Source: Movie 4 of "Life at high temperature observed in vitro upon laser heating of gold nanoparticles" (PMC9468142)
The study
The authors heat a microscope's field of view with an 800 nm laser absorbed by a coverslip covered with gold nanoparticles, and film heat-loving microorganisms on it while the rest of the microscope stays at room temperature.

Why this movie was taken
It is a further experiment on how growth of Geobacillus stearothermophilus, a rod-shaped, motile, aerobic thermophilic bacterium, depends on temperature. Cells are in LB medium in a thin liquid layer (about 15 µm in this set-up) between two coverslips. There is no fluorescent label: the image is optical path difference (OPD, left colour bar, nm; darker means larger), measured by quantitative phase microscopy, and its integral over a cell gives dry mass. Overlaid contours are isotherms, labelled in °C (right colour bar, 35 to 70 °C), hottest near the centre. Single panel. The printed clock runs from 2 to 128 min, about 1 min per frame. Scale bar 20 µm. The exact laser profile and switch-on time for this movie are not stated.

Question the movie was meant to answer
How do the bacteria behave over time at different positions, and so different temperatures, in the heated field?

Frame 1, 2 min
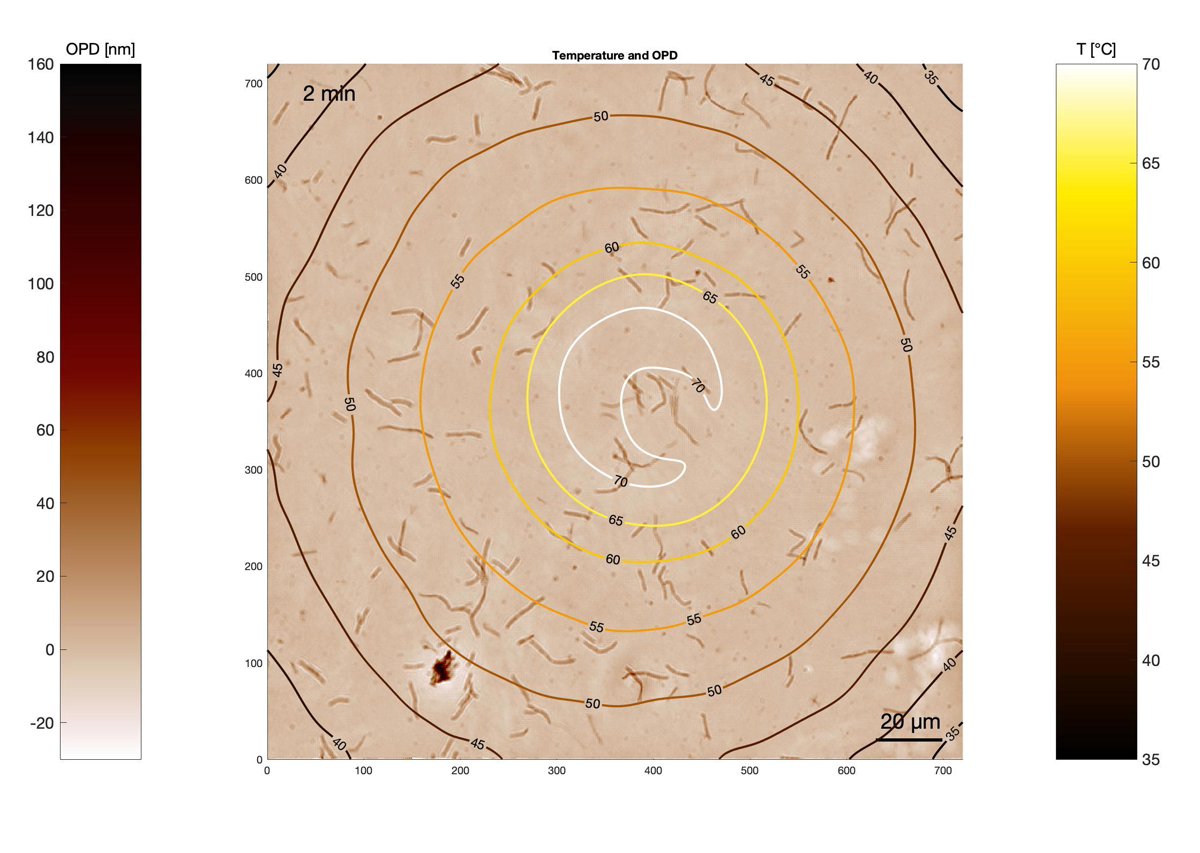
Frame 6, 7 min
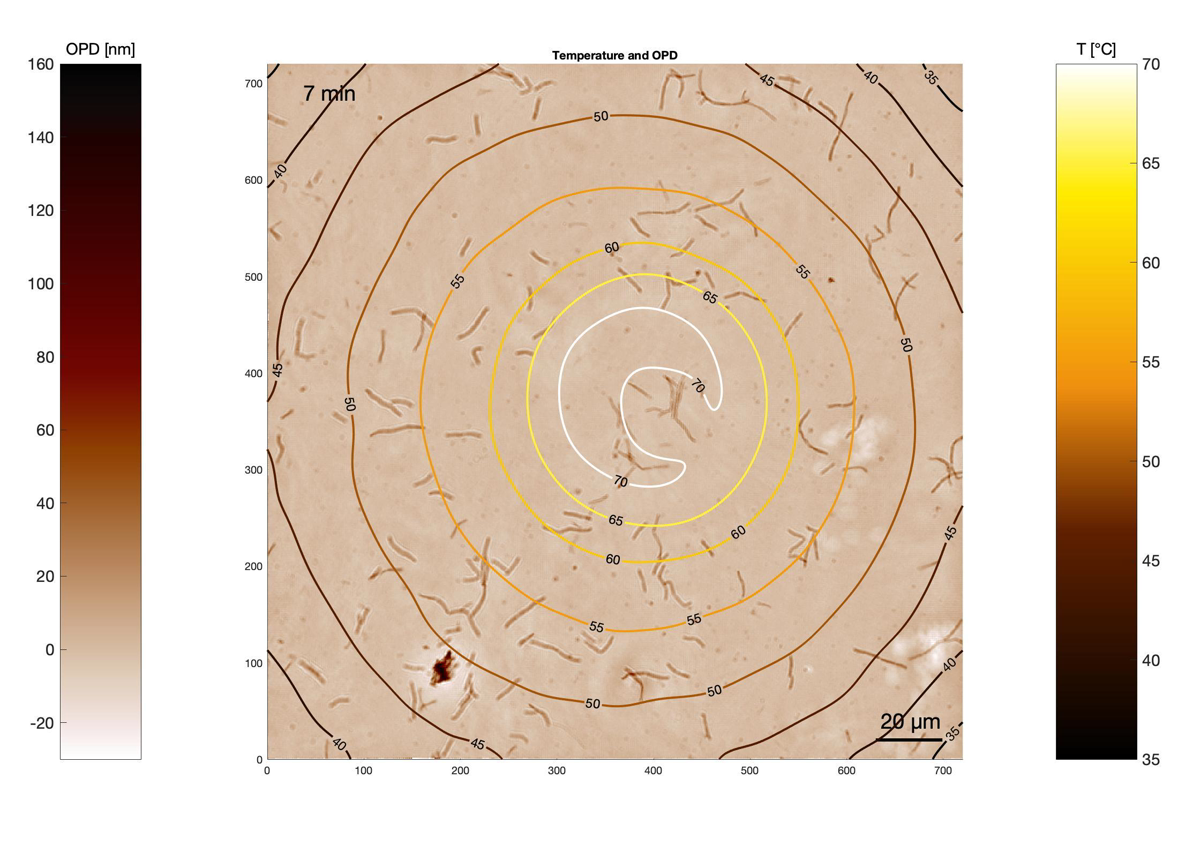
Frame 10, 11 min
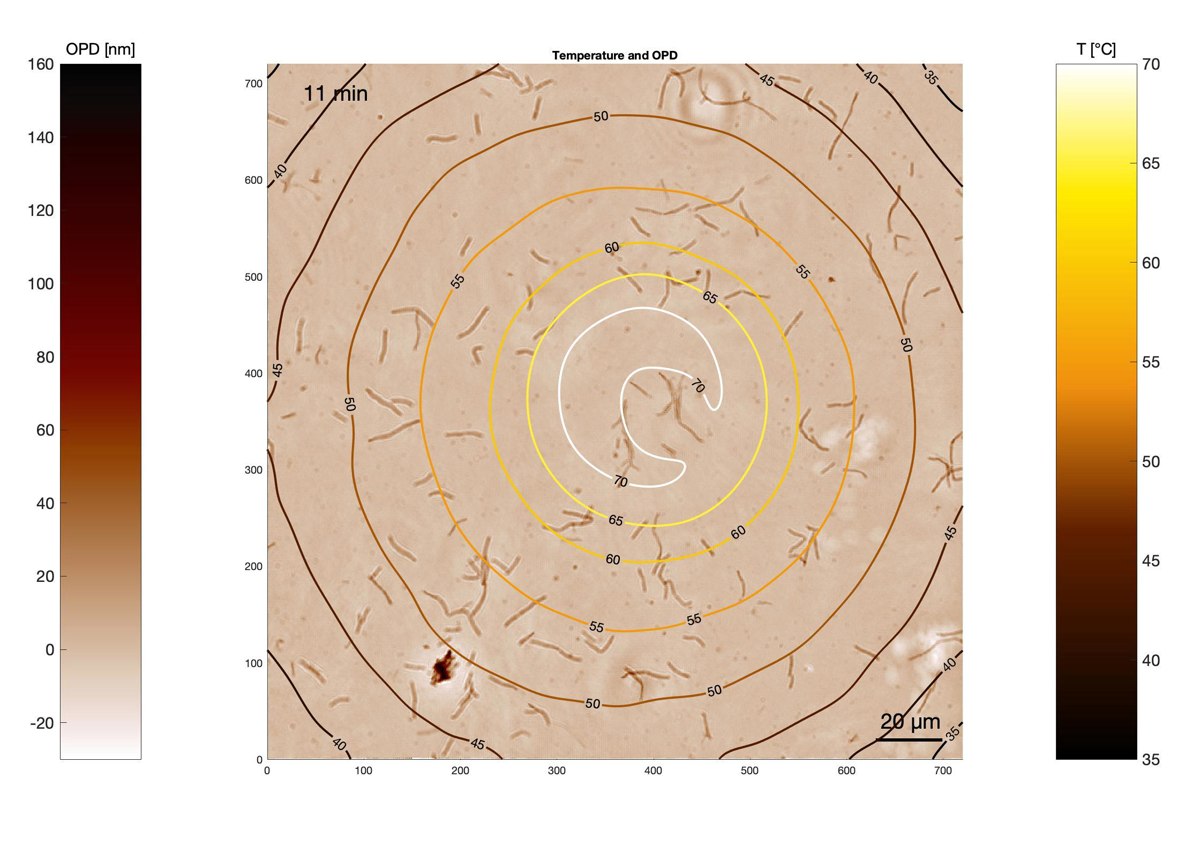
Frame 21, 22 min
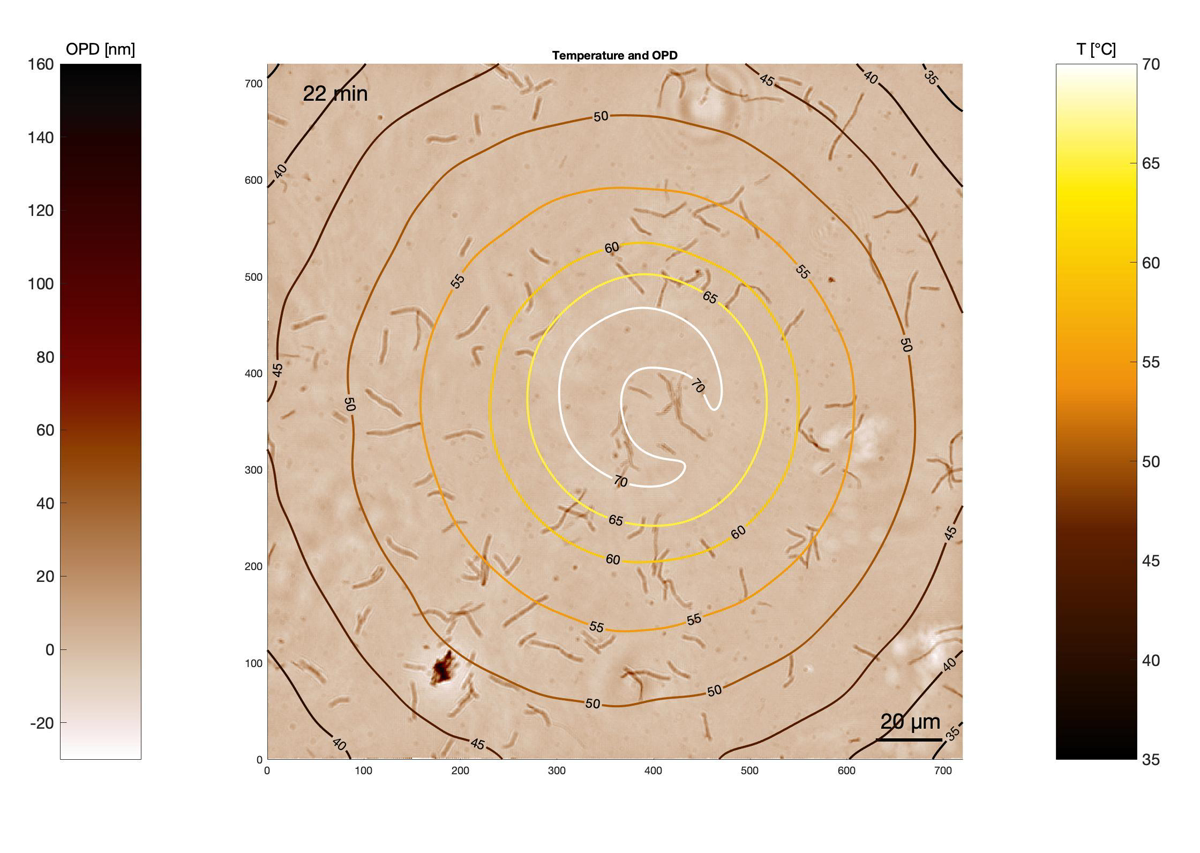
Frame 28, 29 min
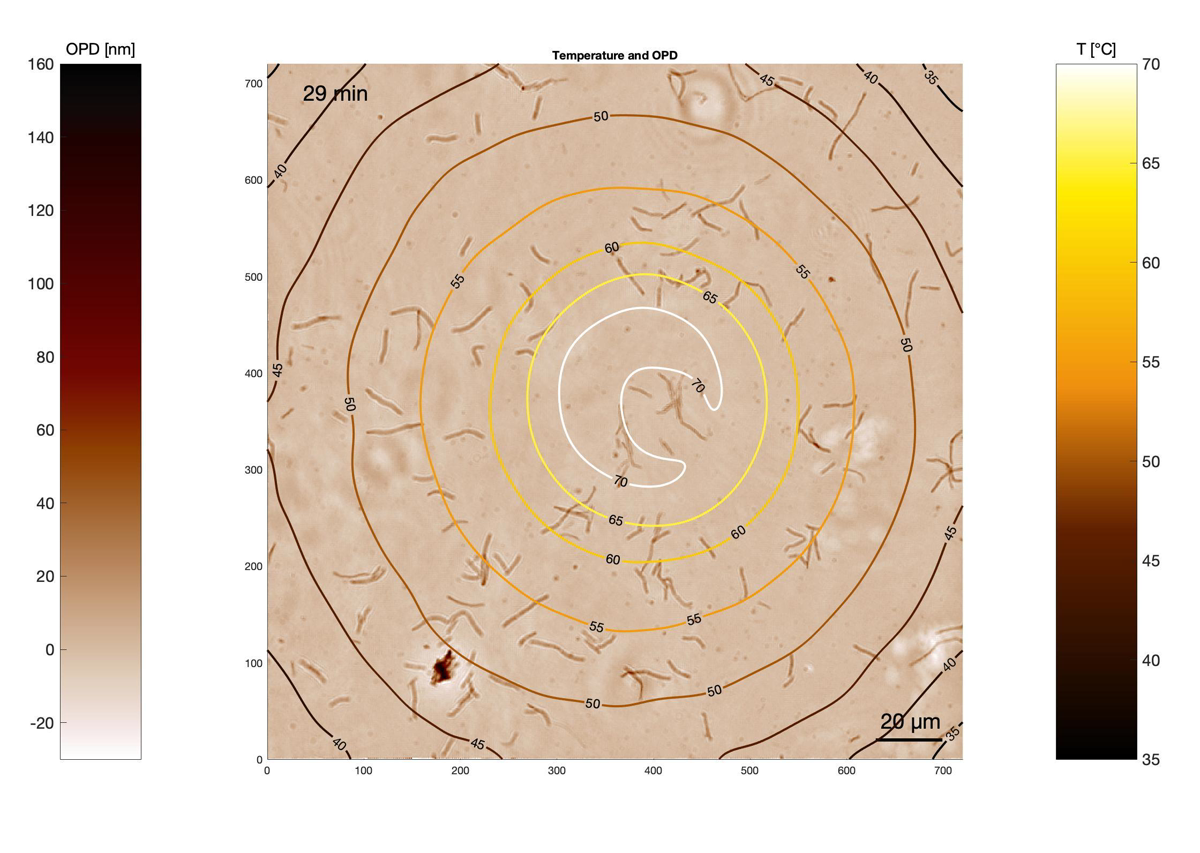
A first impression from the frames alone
Stopped central cells may have lost dry mass without losing their outline. Seen: central rods look comparable to other rods at first. After they stop, at about 11 min, they look thinner and paler than warm-band rods and stay so to the end, with no gross lysis. Established: OPD integrated over a cell reports dry mass, so a permeabilised cell that leaks solutes and small proteins should lose OPD while its wall keeps its shape. Inference: the movie may hold a label-free death signal. Arrest with an intact membrane predicts constant mass, whereas death with leakage predicts a one-time drop. I judged paleness by eye and did not measure it; lying slightly out of focus would look similar.

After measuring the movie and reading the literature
Overheated rods slowly lose a little mass
In one movie, two of three measurable bacteria at about 70 °C slowly lost optical mass over two hours while staying visible as rods; there was no sudden drop when they stopped, nothing tests whether they were dead, and the paper's own supplement already plots one such cell losing mass.

The first reader suspected that rods in the 70 °C notch stop at about 11 min, then turn thin and pale because they die and leak. The test that would settle this, a membrane dye or a return to 60 °C, does not exist here, and the predicted one-time drop came out negative. What can be measured is OPD, recovered from the movie's colour bar.

The central rods are paler, but not thinner. Their peak OPD is about 21 nm after settling and 19.4 nm at the end, against a steady 24 nm in the coolest rods. Only three central rods are measurable, and they lie at the low end of, but inside, the range of 14 outer rods. Half of the contrast is there in the first two frames.

The timing is wrong. OPD is lowest while rods still move (18.5 nm, frames 3-8) and rises as they settle; both rods tested step up, not down. The early fall in total central mass follows rods leaving the area or passing under the drawn contour.

A slow decline remains. Pooled section OPD in the centre falls about 6 % per hour while the coolest rods are flat. With automatic tracking, two of two isolated central rods fall 7-11 % per hour in section OPD and mass, against two of 40 rods more than 55 µm away. A third central rod, in a bundle, hardly changes. Further points count against the claim: 11 of those 40 outer rods fall in section OPD alone, section OPD also falls in the crowded 37-55 µm ring where cells grow, and part of the central mass fall is shrinking visible area. Side halos do not differ between zones on average, which argues against simple defocus, but no refocusing was done. In M3, pale central rods multiply, and in M1 some rods are pale before heating, so paleness alone is not death; those are intensity images.

The likeliest account is slow loss of material from arrested cells, about 55%; an optical cause is about 30%. Death, leakage and self-degradation are all untested.

The source already holds the core result. Fig. S7 circles a rod in this notch, Fig. S8 plots its mass falling from about 0.95 to 0.65-0.7 pg, and Figs S8c and S9 show a slightly negative rate at 70 °C. The text found does not comment on it. The nearest outside paper opened uses refractive index to tell light-inactivated bacteria from living ones. The finding is real in part, small, and already plotted.

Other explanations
1. Optical or measurement effect in the hot centre (settling, tilt, focus, background), about 30%. For: OPD changes fastest while rods move, and recovers on settling; the two tracked rods have unequal side halos (about -0.10 and -0.31 of peak). In M1 some rods are pale before heating, others turn pale between frames 4 and 6 and stay pale with the laser off; in M3 pale central rods multiply, so paleness alone is not a death mark, though these are intensity images. Against: width constant; median halo/peak in the centre (-0.20) matches the other zones (-0.17 to -0.22); two stationary specks ((423,307), (387,347)) do not fade after frame 12. No refocus test.
2. Intact arrest with constant mass, about 10%. For: rod B. Against: pooled slope and rods A, C.
3. One-time leakage at arrest near 11 min, about 3%. Against: steps are positive. Earlier loss is not excluded: Fig. S8b falls mostly by 15-20 min. In the movie the early centre fall (15.9 to 11.7 pg) goes with rod area (174 to 138 µm²), so it is mostly rods leaving or hidden.
4. Starting difference alone, about 2%: explains about half of the late contrast, not the slope.

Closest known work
Nearest: PMC9468142 (source, opened): same movie and zone, falling dry mass of one 70 °C rod and negative rate in Figs S8, S9. Left as new here: absence of a drop at arrest, constant width, and the comparison with 40 outer rods; these refine, not extend, the result.
PMC8151141 (opened at keyword passages): holotomography of bacteria inactivated by light, using refractive index to tell inactivated from living cells and noting that shape may be unchanged; differs in killing agent and species, with no heat.
Abstract only: PMC8821584 (label-free live/dead phase imaging of cell cultures), PMC9325748 (holographic yeast viability), PMC6737244 (peptide-killed bacteria leak cytoplasm).
Searches on heat leakage and Geobacillus above its maximum found nothing closer.

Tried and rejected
Mass of the whole central group as a death signal: rejected, rods leave or pass under the contour. Thinning: no change in width. Downward step at frames 9-11: none. Quantifying M1-M3: tinted intensity images without OPD. Fixed boxes on some outer rods (k2, k6, k11) were spoiled by rods moving or joining; replaced by automatic tracking (a first version, a check, gave no output).

